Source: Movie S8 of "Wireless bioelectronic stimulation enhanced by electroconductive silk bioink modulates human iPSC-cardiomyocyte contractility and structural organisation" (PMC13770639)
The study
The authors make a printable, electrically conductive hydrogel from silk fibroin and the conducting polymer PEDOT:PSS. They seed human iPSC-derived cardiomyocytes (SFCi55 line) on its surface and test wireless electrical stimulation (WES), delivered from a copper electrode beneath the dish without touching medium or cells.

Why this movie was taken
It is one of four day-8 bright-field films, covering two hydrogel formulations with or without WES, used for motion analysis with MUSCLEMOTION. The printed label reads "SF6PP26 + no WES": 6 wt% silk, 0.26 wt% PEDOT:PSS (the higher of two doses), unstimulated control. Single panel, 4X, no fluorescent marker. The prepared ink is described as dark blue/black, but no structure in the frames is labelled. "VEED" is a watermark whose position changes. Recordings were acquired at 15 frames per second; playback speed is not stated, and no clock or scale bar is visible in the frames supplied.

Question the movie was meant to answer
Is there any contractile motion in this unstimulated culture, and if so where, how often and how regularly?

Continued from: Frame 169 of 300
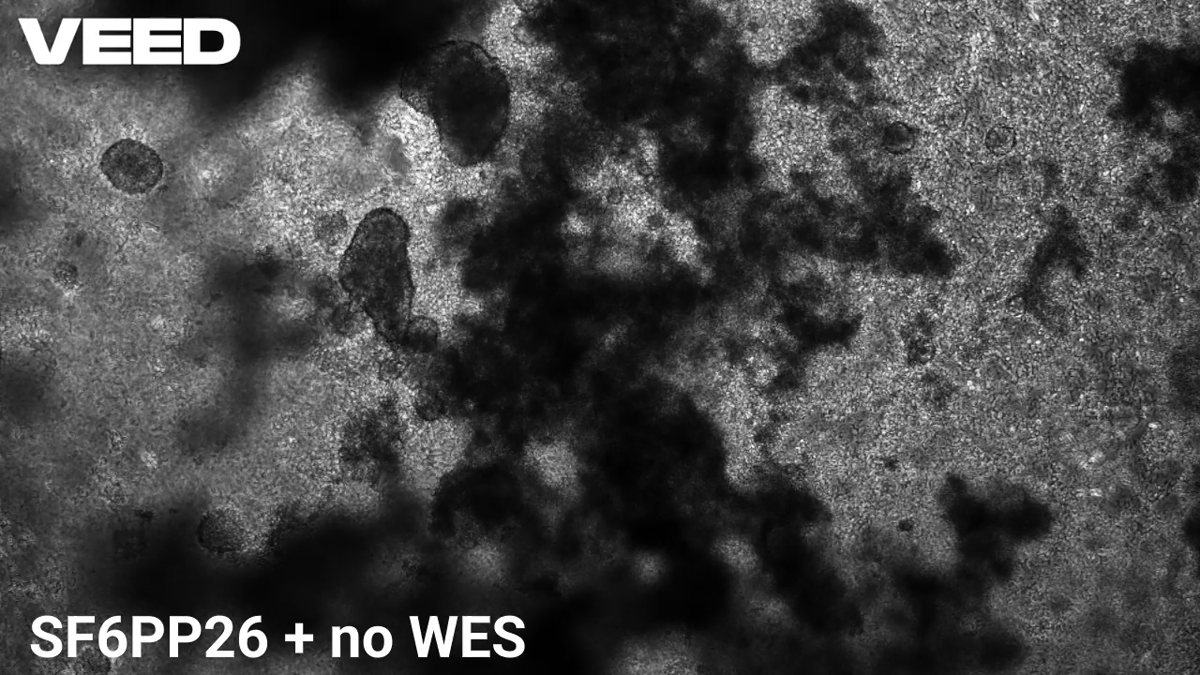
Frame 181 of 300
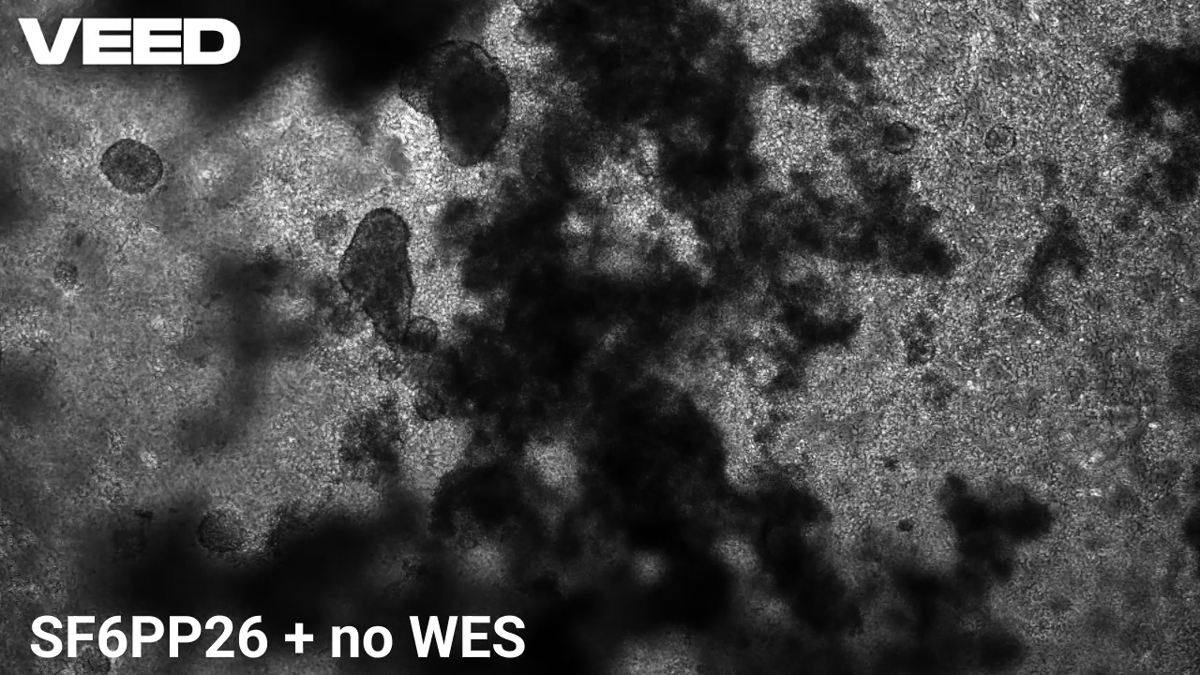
The elongated body reaches the peak of its third contraction at about frame 173 and is well into relaxation by frame 181, when the lobe on its narrow end has covered most of the way back. The lobe looks a little different because it is being carried toward the main body and then released. It is part of the whole body's shortening, as the opposite end also moves, so the lobe need not be a pacemaker of its own.

The half-buried round body contracts again at about frames 177 to 181, one recorded image behind for the third time. One small round body beyond the opaque masses also twitches, near frame 173. The near-spherical body stays relaxed, so strong beating in its neighbours neither triggers nor visibly pulls it.

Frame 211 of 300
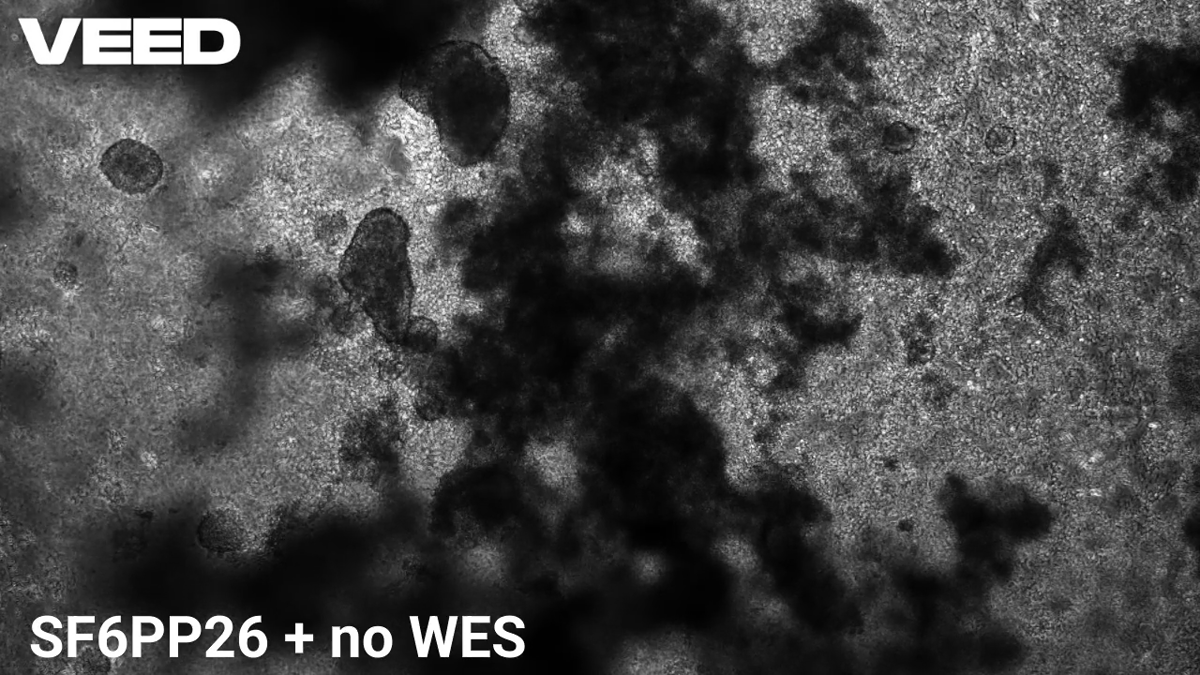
The elongated body completes its recoil by about frame 190 and then rests to frame 211, so the lobe returns to its relaxed, flatter appearance. The half-buried round body relaxes over the same frames. This is the resting part of the cycle, about 0.5 seconds at 15 recorded images per second, and it follows a beat of the same size and duration as the two before it. Equal beats suggest that calcium stores refill well enough between contractions to give steady force, though calcium itself is not reported here.

The near-spherical body also stays relaxed and has now gone more than 1.6 seconds since its second beat, longer than its earlier interval of about 1.3 seconds. Its pacing is therefore slower than its neighbour's and may be irregular. Weak movement near frame 186, in a gap in the opaque material and at the far edge of the field, is the only other sign of activity.

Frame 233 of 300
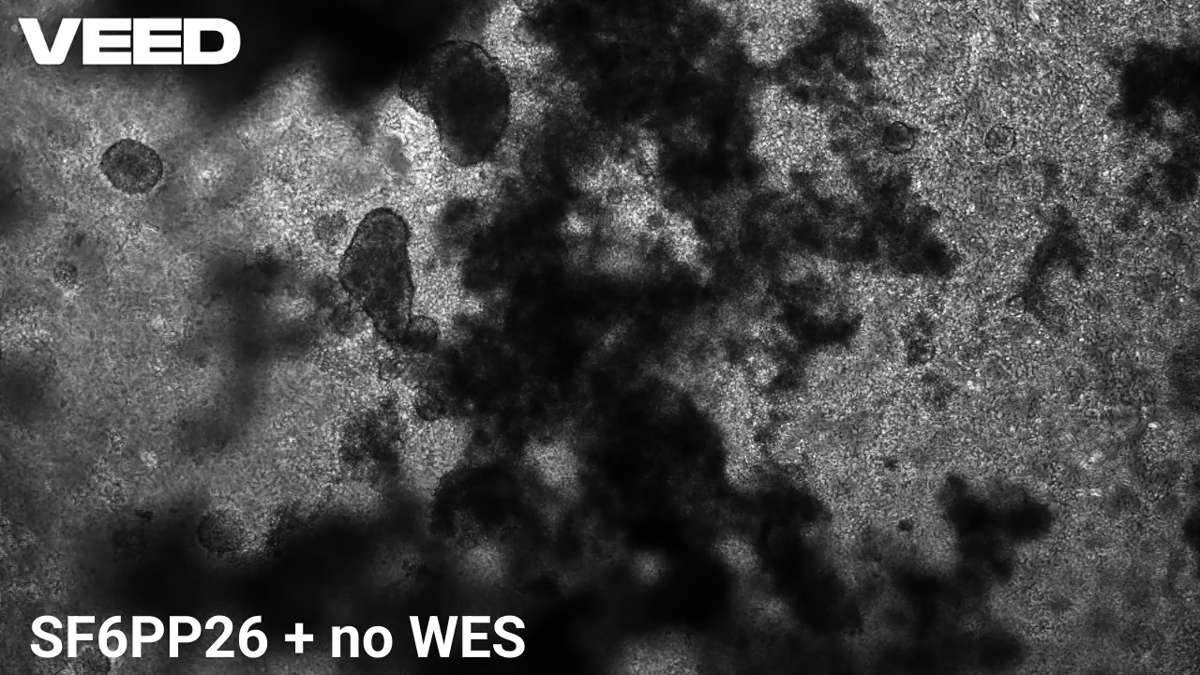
The near-spherical body beats for the third time, at about frames 216 to 222, and relaxes before the elongated body starts. Its interval is now about 1.9 seconds at 15 recorded images per second, against about 1.3 before, so this aggregate is slow and irregular. Variable pacing in an isolated aggregate could come from unsteady pacemaker drive or from impulses that fail to spread through it; motion alone cannot choose.

The elongated body then begins its fourth contraction near frame 229 and is close to fully shortened at frame 233, drawing its lobe and the surface below toward its middle. Its interval is unchanged. The two small round bodies beyond the opaque masses also fire at different moments, near frames 216 and 229. Regular and irregular pacing therefore sit side by side on the same gel.

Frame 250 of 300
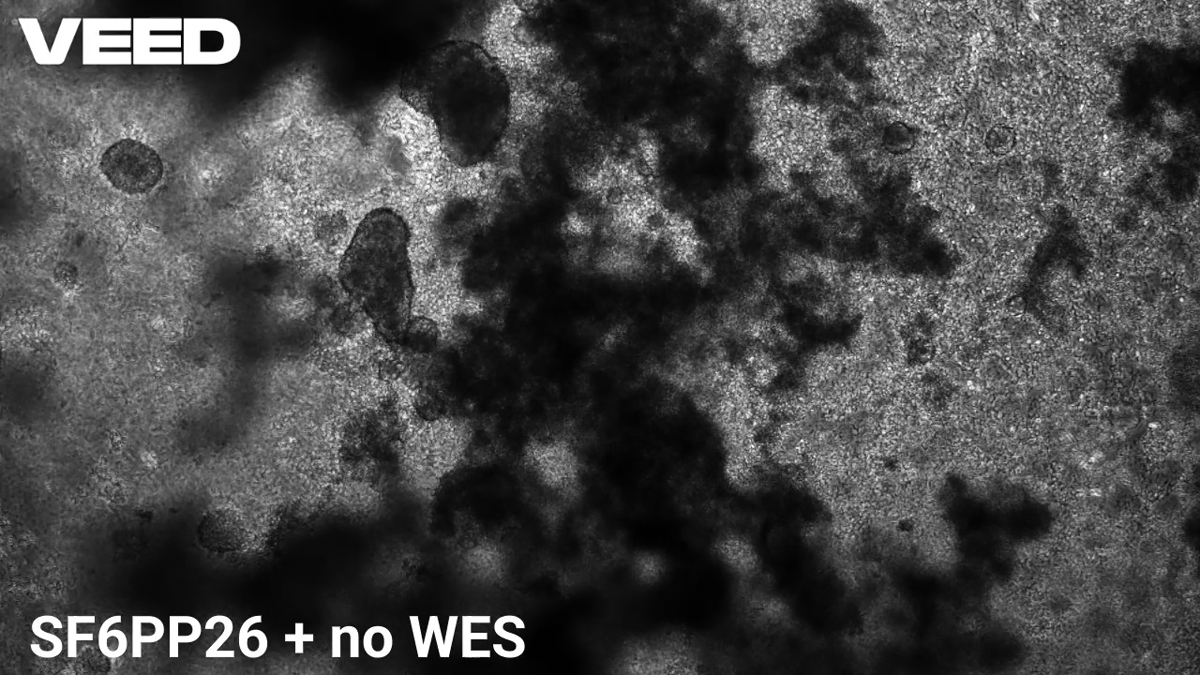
The elongated body peaks in its fourth contraction at about frame 237 and then relaxes, so that by frame 250 its narrow end and lobe are back at rest. The contraction does not persist as a contracture: the lobe moves back at the usual speed, which implies that the cells end each contraction promptly, presumably by clearing calcium.

The half-buried round body again follows, contracting at about frames 237 to 241 and relaxing by frame 250. Its delay of about one recorded image has held over four beats, which favours a shared impulse or a stable coupling over coincidence, although they lie about two body lengths apart with no visible bridge. The small granular body near the near-spherical one also moves weakly near frame 241. The near-spherical body itself is relaxed.

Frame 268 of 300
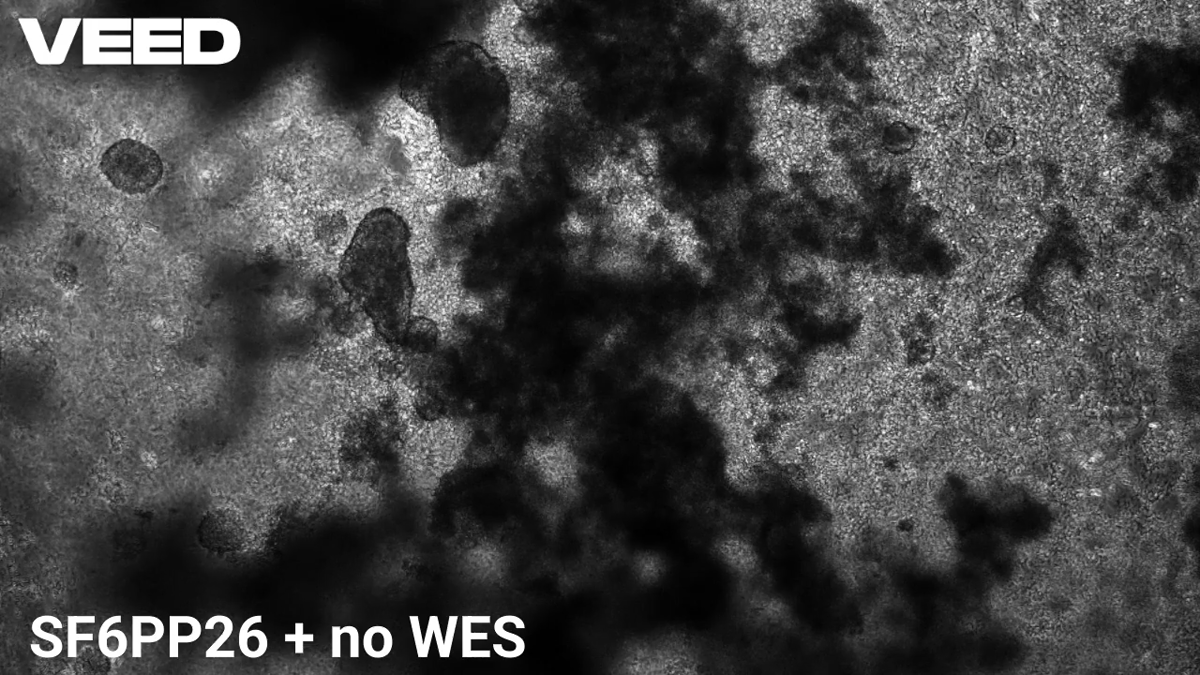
The main bodies rest between beats. The elongated body, its lobe, the half-buried round body and the near-spherical body all hold their relaxed positions, and the surface below the elongated body is no longer pulled. At 15 recorded images per second this pause lasts about 0.3 seconds, which fits inside one cycle of the elongated body and says nothing against its pacing.

The near-spherical body has been quiet since its third beat, for about half a second, which is also well within its intervals so far. A weak twitch shows near frame 263 in a small grainy gap within the opaque material, away from all of these bodies. Cells therefore seem to be active there as well, and others fully hidden by the opaque masses could beat unseen.

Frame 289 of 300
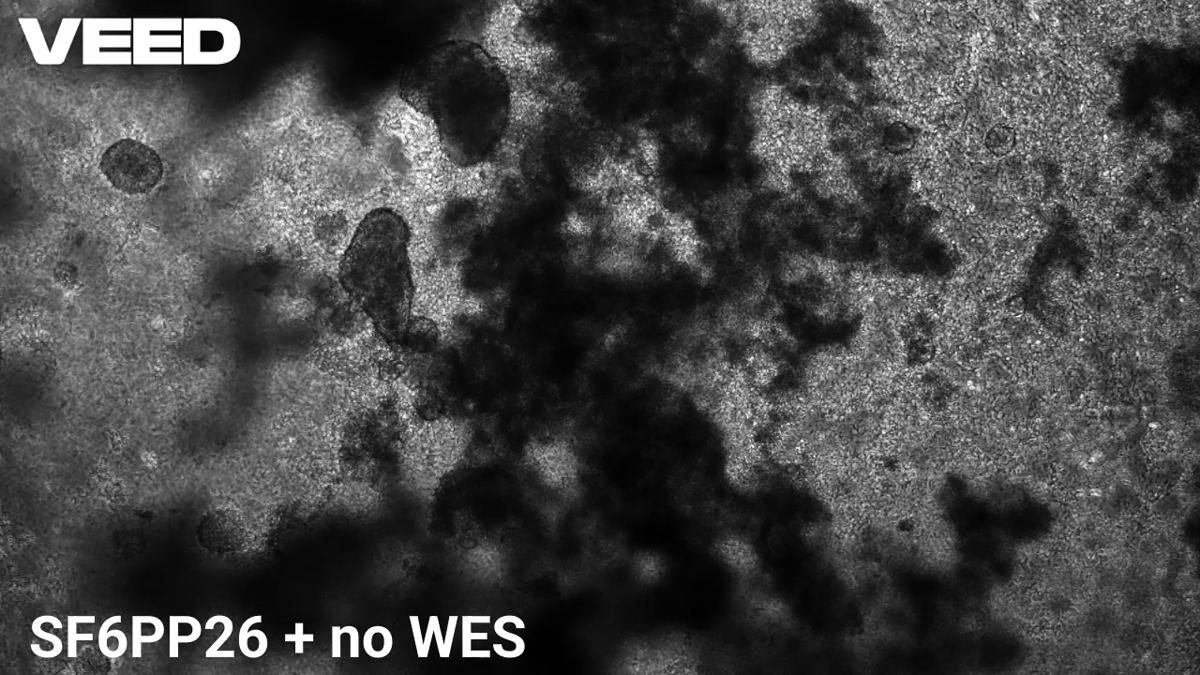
The elongated body remains relaxed through this interval, as does the half-buried round body that beats with it, and both should be nearing their next contraction if the rhythm holds. The pause so far agrees with the 14 to 15 recorded images between earlier beats.

The two small round bodies beyond the opaque masses twitch separately, near frames 271 and 284. The second one has now beaten six times, about every 0.8 to 0.9 seconds at 15 images per second, faster than the elongated body. Small bodies can pace faster than large ones: in human iPSC-cardiomyocyte spheroids elsewhere, larger ones beat more slowly (PMC12900431). Size does not explain everything, since the near-spherical body is smaller than the elongated one and yet slower. It has not beaten again here.

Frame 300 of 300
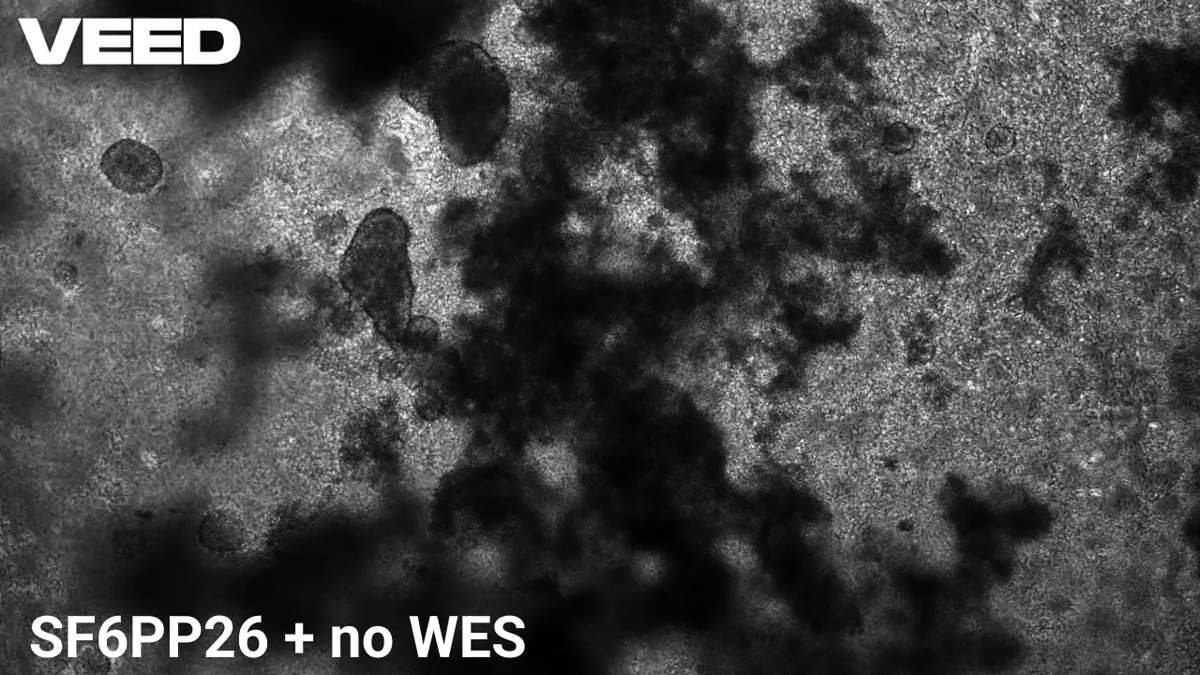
The elongated body starts a fifth contraction near frame 293 and is fully shortened when the film stops, so only its recoil is missing. The lobe and the small round body just below look different because they are carried toward the main body, as in the four earlier beats. The half-buried round body contracts with it at about frame 297, and the near-spherical body stays relaxed.

From the first to the fifth beat the elongated body keeps intervals of 14 to 15 recorded images, about 0.94 seconds at 15 per second, or roughly 64 beats per minute. The near-spherical body gave only three uneven beats. Over about 4.7 seconds in all, this unstimulated culture therefore contracts spontaneously at several places, with no single rhythm across the field. Why the aggregates remain out of step, and whether WES or the PEDOT:PSS dose would change that, cannot be told from this film alone.

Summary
Human iPSC-derived cardiomyocytes usually pace themselves: membrane currents and calcium cycling bring them to threshold, released calcium shortens the sarcomeres, and gap junctions pass the beat to touching cells. Without WES, any rhythm here had to come from the culture itself. It did: several compact, granular bodies, very probably cardiomyocyte aggregates, contract spontaneously among opaque, probably PEDOT:PSS-rich masses.

The film contains about 70 distinct images, each held for four or five frames, so at 15 images per second it lasts about 4.7 seconds. In that time the elongated body beats five times (about frames 55, 115, 175, 237 and 298), shortening by roughly 1% of its length and pulling its attached lobe and the surface below toward its middle. Each complete beat lasts about 0.3 seconds. A half-buried round body beats at the same rate, about one recorded image later. The near-spherical body beats only three times (about frames 17, 98 and 219), out of step with both. Two small round bodies beyond the opaque masses and a few weaker sites keep further rhythms. The plain grainy surface away from the bodies shows no contracting sheet.

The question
Yes, there is contractile motion without WES, but it is small, local and not shared across the field. Where: most clearly in the elongated body with its lobe (frames 49 to 61, 109 to 121, 169 to 181, 229 to 246 and from 293), the half-buried round body, the near-spherical body and the small round bodies in the far field. How often: at 15 images per second the elongated body beats about every 0.94 seconds (roughly 64 per minute), the clearer of the two far bodies about every 0.8 to 0.9 seconds, and the near-spherical body after 1.3 and then 1.9 seconds. How regularly: the elongated, half-buried and far bodies are regular to within about one image, whereas the near-spherical body is irregular, though from only three beats. These rates depend on each distinct image being one camera exposure. Weak movement of the large lobed body's flank and of gaps in the opaque material is less certain, and cells fully hidden there cannot be judged. The film alone cannot show what WES would change.

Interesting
1. Aggregates on the same gel keep different rhythms, so the conductive substrate alone does not bring them into step here. They may lack gap-junction contact, or the gel may carry too little current between them. I am confident of the separate rhythms, not of the cause. In the study's calcium film of the same unstimulated formulation, separate bodies also flash at different intervals. Simultaneous calcium imaging with connexin 43 staining would test for missing contacts.

2. The half-buried round body follows the elongated one by about 0.07 seconds on five beats, although they lie about two body lengths apart with no visible bridge. Hidden cells, the gel or mechanical pull could link them, or two similar natural rates could stay in step by chance over so few cycles. Elsewhere, cardiomyocyte clusters brought into contact synchronise and regain separate rhythms when parted (PMC8178324). My confidence in real coupling is moderate. A longer recording, and cutting or pacing one body, would test it.

3. The opaque material is patchy and lies at several depths. If it is PEDOT:PSS, conductivity and stiffness may differ from place to place, which could help explain regular and irregular pacing side by side. I am fairly sure of the patchiness but not of its composition or effect. Raman mapping with local conductivity and stiffness measurements, matched to calcium activity, would test this.

